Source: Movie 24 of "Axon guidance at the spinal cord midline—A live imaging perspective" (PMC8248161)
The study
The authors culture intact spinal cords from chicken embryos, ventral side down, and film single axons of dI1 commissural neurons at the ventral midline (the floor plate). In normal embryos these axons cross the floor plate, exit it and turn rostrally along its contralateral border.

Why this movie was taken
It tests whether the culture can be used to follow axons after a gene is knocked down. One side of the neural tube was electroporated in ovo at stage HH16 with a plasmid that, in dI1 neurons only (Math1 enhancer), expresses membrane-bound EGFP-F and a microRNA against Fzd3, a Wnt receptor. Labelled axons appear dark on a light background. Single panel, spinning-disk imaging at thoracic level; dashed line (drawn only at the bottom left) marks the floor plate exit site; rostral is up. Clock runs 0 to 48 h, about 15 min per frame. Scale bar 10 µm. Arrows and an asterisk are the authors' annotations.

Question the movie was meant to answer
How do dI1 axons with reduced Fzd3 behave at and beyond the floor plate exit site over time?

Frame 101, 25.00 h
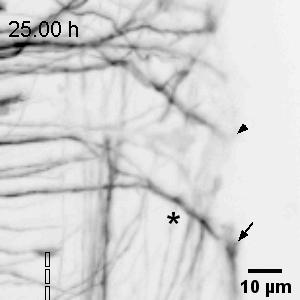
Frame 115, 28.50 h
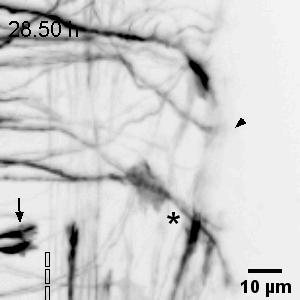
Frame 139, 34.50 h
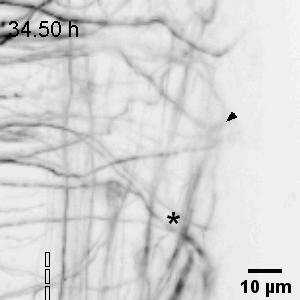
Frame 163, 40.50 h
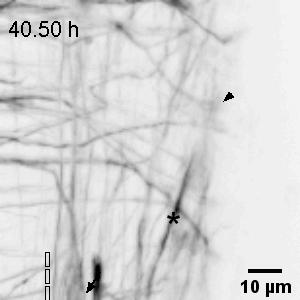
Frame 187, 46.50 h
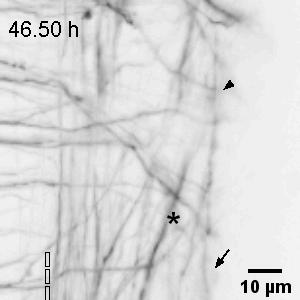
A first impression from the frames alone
The caudal shafts left by misturned axons are no longer evident later, so some errors may be withdrawn. Frames: two misturned axons leave the field caudally by about 24-26 h and a third reaches its caudal edge at 32.5 h. At 25 h a continuous shaft runs from the bend to the caudal edge of the field. By 45.25 h the track instead appears to end in a compact tip close to the old bend, with no distinct shaft caudal to it. A caudal hook is present at 42.5 h, and another shorter one at 48 h. The notes treat this as one withdrawn branch, but several shafts should still pass here. Inference: misrouted axons may retract hours after a turn that looked committed, which would make fixed-time scoring of caudal errors an underestimate. Loss of focus or fading label is a serious alternative.

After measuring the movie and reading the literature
Wrongly turned axons: withdrawal not shown
Nerve fibres that turned the wrong way after crossing the spinal cord midline become hard to see later in this film, but the label dims, the tissue drifts and a faint line remains where they ran, so the film does not show that the mistakes are withdrawn.

Do commissural axons lacking Fzd3 that have turned caudally later take the mistake back? This film does not show it, and two tests that would settle it, other focal depths and single-axon identity, cannot be run on a projection.

What prompted the idea is partly there. A shaft reaches the bottom of the field at 25-26 h, and at 45.25 h the same track seems to end in a dark tip. But the loss is not one late step: the distal shaft is already gone at 29.25 h, before a third marked axon arrives, and a long hook is back at 42.5 h.

Three corrections matter. The tissue moves rostrally by 11-14 µm, as the authors' own arrowhead shows; after allowing for it the 45.25 h tip lies about 8 µm caudal to the old bend. The label dims: the track's contrast falls from 44 to 24 and then 16. And a faint line does continue below the tip in 6 of 6 frames from 44.75 to 45.75 h, at about half the early shaft's contrast and about ten times that of empty tissue. It could be the dimmed shaft or another axon.

Two controls, each a single axon, show why a faint shaft is weak evidence of absence. In Movie 25, with the same knockdown, the one caudal shaft that could be followed stayed in place for about 9 h while its contrast fell from 16.6 to about 4; a second was lost among neighbours. In this movie a late caudal turner marked by the authors drops from contrast 30-40 to 13-18 at the border and leaves no distinct shaft. It was dim from the start, so it says little about bright axons.

Several measurements go against fading as a full account. The distal end disappears by 29.25 h while the track is still strong, the hook shortens by about 12 µm between 42.5 and 45.25 h, and earlier cones were well seen at this border. Local retraction and re-extension, which the paper describes for stalled axons, is therefore possible. No cone was followed back into the field.

The paper reports the shared caudal turn but not the later fate of these axons, and Figure 12b stops soon after the turn. The nearest result, in zebrafish fzd3a mutants, is that misturned axons extend long distances the wrong way.

Verdict: partly real as an image; withdrawal, and undercounting of errors, not supported.

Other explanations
1. Short-range retraction and re-extension of one process. For: points (i) and (ii); the paper describes transient retraction and re-extension of stalled axons. Against: axons in the bundle cannot be told apart, and a passing growth cone could make the 42.5 h hook. About 50% for some such movement; compatible with the main reading.
2. Full withdrawal of one or more misturned axons (the first reader's idea). For: the early distal loss; no clear shaft in the 11-14 µm of tissue that drifts into view. Against: no cone or bulb was followed back into the field; a line remains below the tip; the one shaft followable in movie 25 persists. About 15%.
3. Distal degeneration. For: beads at the outer border at 46.75-48 h and late in control movie 26. Against: not traceable to the misturned axons. About 8%.

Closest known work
PMC5154073 (opened, passages read), nearest: in zebrafish fzd3a mutants 42% of single CoPA axons (79 neurons) turn posteriorly and extend long distances without stalling or wandering. Same: Fzd3 loss and wrong longitudinal turn. Differs: fish, single pioneer axon, mutant.
PMC8248161 (source, opened): retraction and re-extension of stalled axons, not of caudal turners.
PMC5779225 (opened, passages read): Shisa2 randomises turning in rat open-book explants cultured 72 h; posterior axons are still seen then.
Left as new: only the unproved possibility that a caudal turner shortens later; nothing is established.

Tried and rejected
The lateral kymograph was too contaminated to track the end. Row-wise ridge tracking jumps between fascicles and picks up arrows. The first late-cone measurement picked up the asterisk and arrow, so it was redone with annotation masked; my first description of that cone as invisible was too strong, since contrast falls from 30-40 to 13-18. In a check the lateral null is spoiled by arrows at frames 186 and 190. In a check some nulls hit other axons (frames 88, 94, 107, 112). The second caudal turner in movie 25 could not be followed. End positions are by eye, good to perhaps 5-8 px. No adjacent frames are identical (smallest mean difference 1.04).

